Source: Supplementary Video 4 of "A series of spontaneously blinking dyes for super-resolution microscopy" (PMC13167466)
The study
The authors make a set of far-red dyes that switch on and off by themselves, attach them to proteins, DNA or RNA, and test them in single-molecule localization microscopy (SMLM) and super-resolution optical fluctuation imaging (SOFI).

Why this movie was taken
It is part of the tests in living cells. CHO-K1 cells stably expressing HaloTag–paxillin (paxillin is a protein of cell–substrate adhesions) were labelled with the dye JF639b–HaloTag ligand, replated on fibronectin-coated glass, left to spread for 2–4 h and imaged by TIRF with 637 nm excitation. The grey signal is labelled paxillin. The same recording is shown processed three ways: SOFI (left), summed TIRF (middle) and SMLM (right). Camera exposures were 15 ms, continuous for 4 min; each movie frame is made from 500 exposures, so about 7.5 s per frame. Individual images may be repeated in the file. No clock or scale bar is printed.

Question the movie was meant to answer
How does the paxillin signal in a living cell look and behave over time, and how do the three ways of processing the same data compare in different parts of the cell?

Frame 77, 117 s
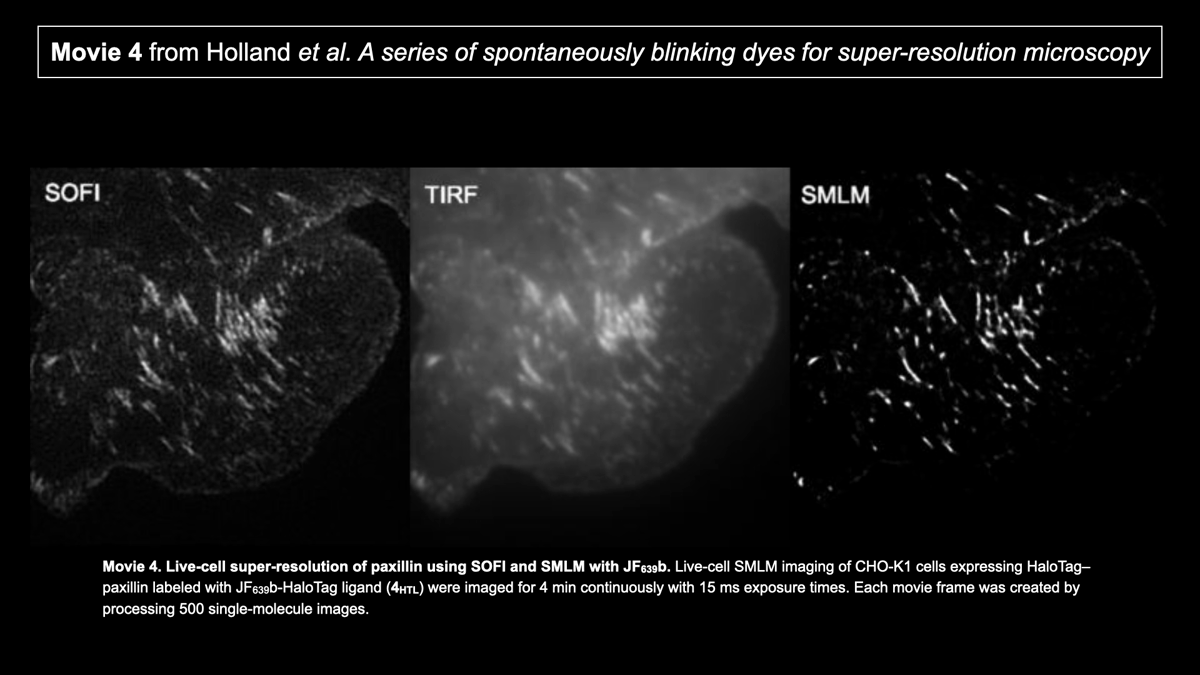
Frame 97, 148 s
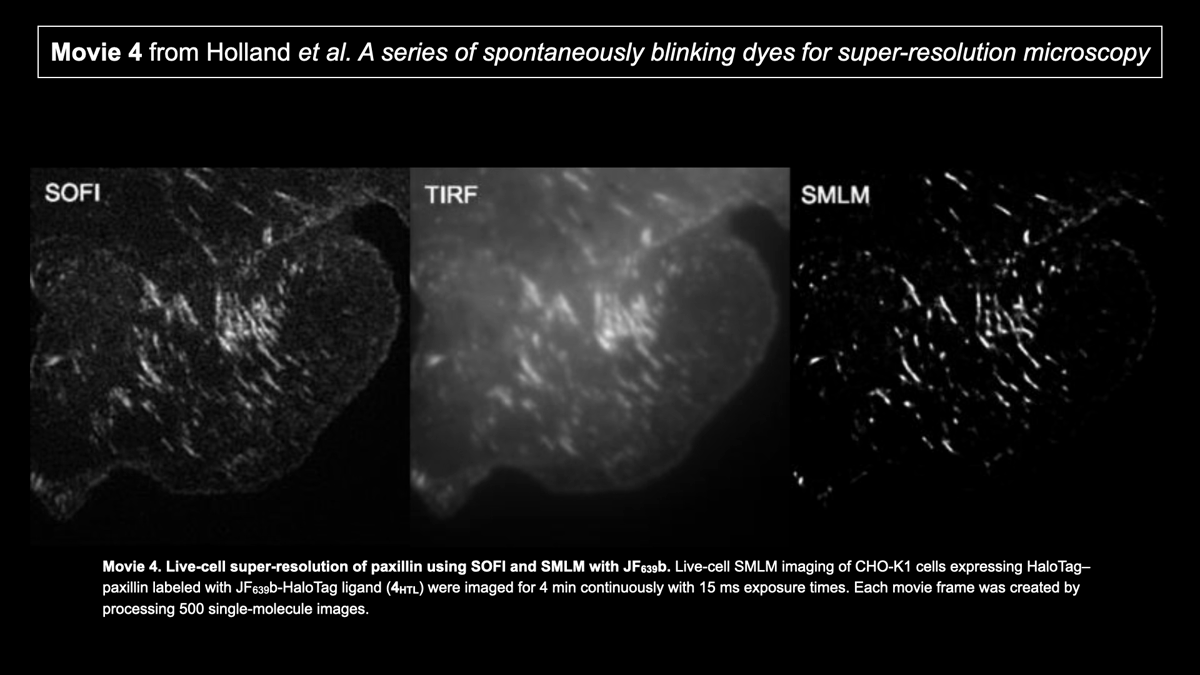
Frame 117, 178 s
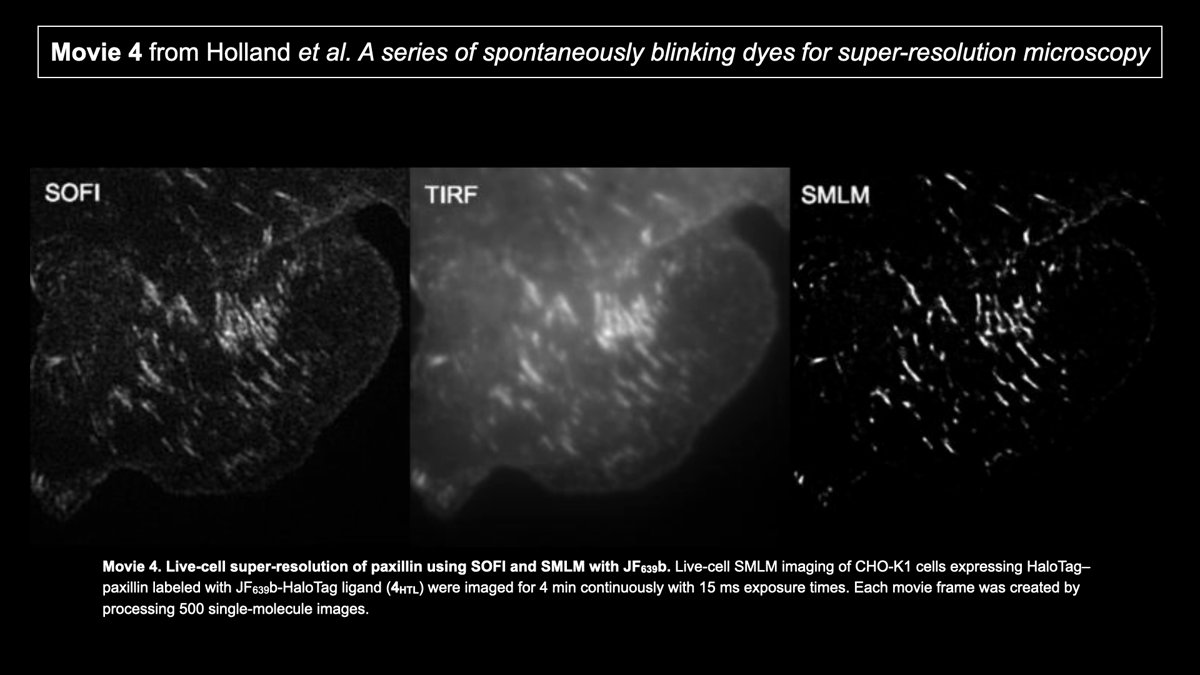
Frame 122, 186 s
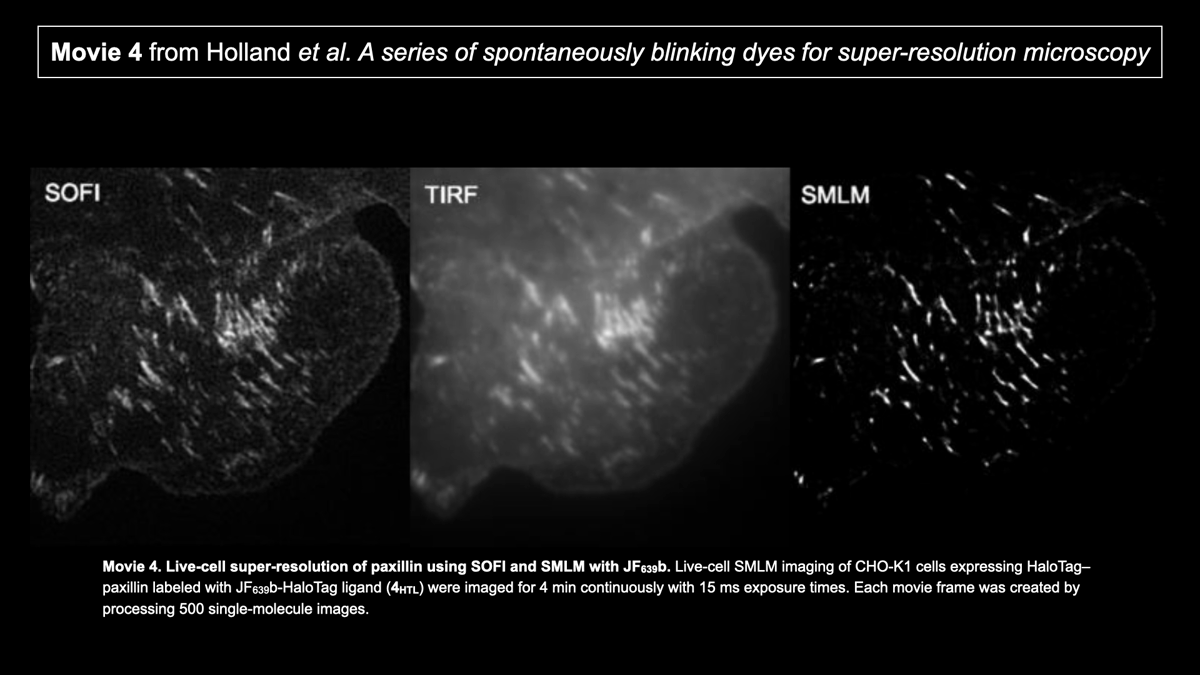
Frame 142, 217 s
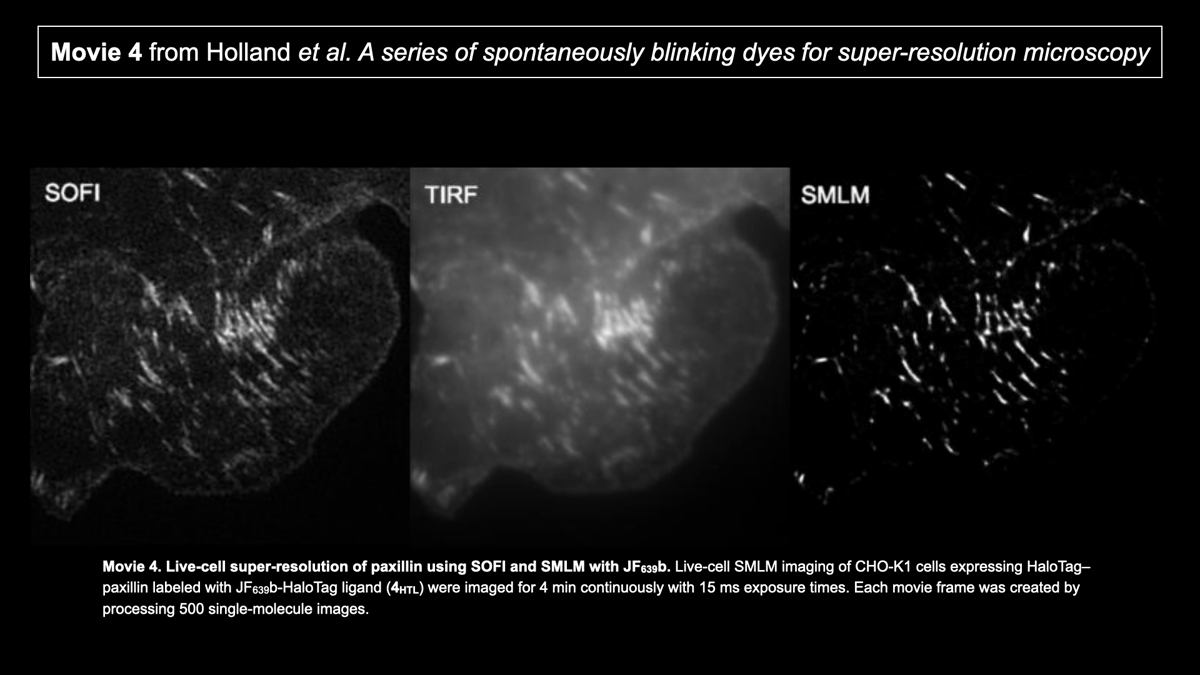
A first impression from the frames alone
A hooked paxillin arc appears behind a slowing edge and stays at fixed sites. Seen: faint spots form a loose arc, then a hooked outline in SOFI and TIRF, and SMLM repeatedly finds compact foci at the same places. It neither travels nor elongates into radial adhesions. Inference: a curved row of small contacts is likeliest. A small podosome-like or ring-shaped adhesion, a clathrin-associated adhesion or a membrane fold remain possible. The curved, non-radial arrangement is unlike the straight adhesions elsewhere in this cell.

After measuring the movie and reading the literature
A curved row of new cell footholds appears
In one cell, a short curved row of at least three tiny adhesion spots gradually brightened in place 1 to 3 micrometres behind the slowly advancing edge over four minutes; the paper's own figures already mark this row, in a comparison of adhesions near the leading edge.

What cannot be tested comes first: the recording has one label, paxillin, in one cell, with no actin, integrin or membrane marker. The identity of the structure is therefore inferred, and n is 1 arc.

What is seen holds up. Near the lower margin a short curved row of paxillin spots builds up. Relative to its surroundings it rises in SOFI from 1.05 to about 2.8 and in TIRF from 1.02 to about 1.45, and SMLM resolves at least three foci. Three old adhesions change little, one rises by a third, an empty patch stays empty and a new straight adhesion doubles, so display gain and bleaching do not explain it. Few randomly placed masks match it (6 and 11 of 3,677), though the mask was picked because it became bright. The three panels come from the same raw data.

All three foci stay put: after removing cell drift they scatter by less than 1 px and creep at 0.04-0.07 um/min, like adhesion sliding in spreading cells (0.05-0.15 um/min) and unlike ventral adhesive waves (1.6 um/min). The row lies 11-16 degrees from the edge and 57-72 degrees from nearby straight adhesions. Three parts of the first report need correction. Signal rises by 15-30 s, before frame 59. Two of three foci lengthen, along the row. And edge slowing is not special: all five margin sections slowed, stopped or hardly moved, yet only one has an arc.

The best reading is ordinary: small new adhesions in a row behind the margin. Similar dots, some never maturing, are known, and adhesions can widen when a lamellipodium pauses. Against it, the arc begins 1.3-1.9 um inside the margin, and its SMLM and SOFI signal per TIRF signal is mostly below that of straight adhesions, so a membrane fold or clathrin- or podosome-like structure is not excluded. No ring is resolved.

The paper has largely been here. The Fig. 2w line scan lies along this row and Fig. 2x plots it; the text ties that comparison to nascent adhesions near the leading edge; an arrow in Extended Data Fig. 9k,m points at the arc's right end, and panels o,q show its foci at the end. Left over are the time course, the fixed sites and the edge-parallel layout. No other movie can test repetition. Real, but already marked and of a familiar kind: low interest.

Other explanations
1) Membrane fold or local approach to the glass. For: TIRF would brighten; weaker localization in the arc than in adhesions. Against: three compact stationary SMLM foci, whereas the cell rim gives no SMLM signal at the sampled point. Not excluded, about 0.09.
2) Podosome/ring or clathrin-associated adhesion. For: hooked, non-radial. Against: no closed ring or dark core resolved in late averages. Not excluded without markers, about 0.08.
3) Ventral adhesive actin wave, stalled. Against: such waves move at about 1.6 um/min; here 0.04-0.07. About 0.04.
4) Artefact (gain, drift, splice, rendering). Against: controls, drift 1-2 px, all three processings agree, though from shared raw data. About 0.02.
5) Rotated or merging ordinary adhesions: the early patch map shows neighbouring adhesions can merge into an off-axis shape; this is a sub-case of the best reading.

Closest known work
Nearest is PMC13167466 (source, opened): the same arc, as endpoint images, a line scan and an arrow. Left over: the time course, the fixed positions and the edge-parallel layout.
PMC2535565 (opened): YFP-paxillin in spreading cells, 194 new adhesions in 8 cells, formed beyond the line joining the outermost adhesions; some dots never became streaks; adhesion sliding 0.05-0.15 um/min, like here. Differs: fibroblasts, flow measured, no curved row emphasised.
PMC4167701 (opened): adhesions grow sidewise and join circumferential actin when the lamellipodium stops. Differs: integrin-marked filopodial adhesions in REF52 cells.
PMC3206032 (opened): paxillin-containing ventral waves; these propagate.
Choi 2008 was seen only as a citation in a check, not opened.

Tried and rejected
Edge by steepest TIRF gradient jumped onto the arc; replaced by threshold edges, with margin sections re-measured. The right-edge readout in a check was saturated by the next panel; re-measured in a check. First panel registration was caught by the caption; replaced. Two scripts returned nothing. Gain, bleaching and drift rejected as causes. Onset at frame 59 rejected as too late. Edge slowing as a sufficient cause rejected.

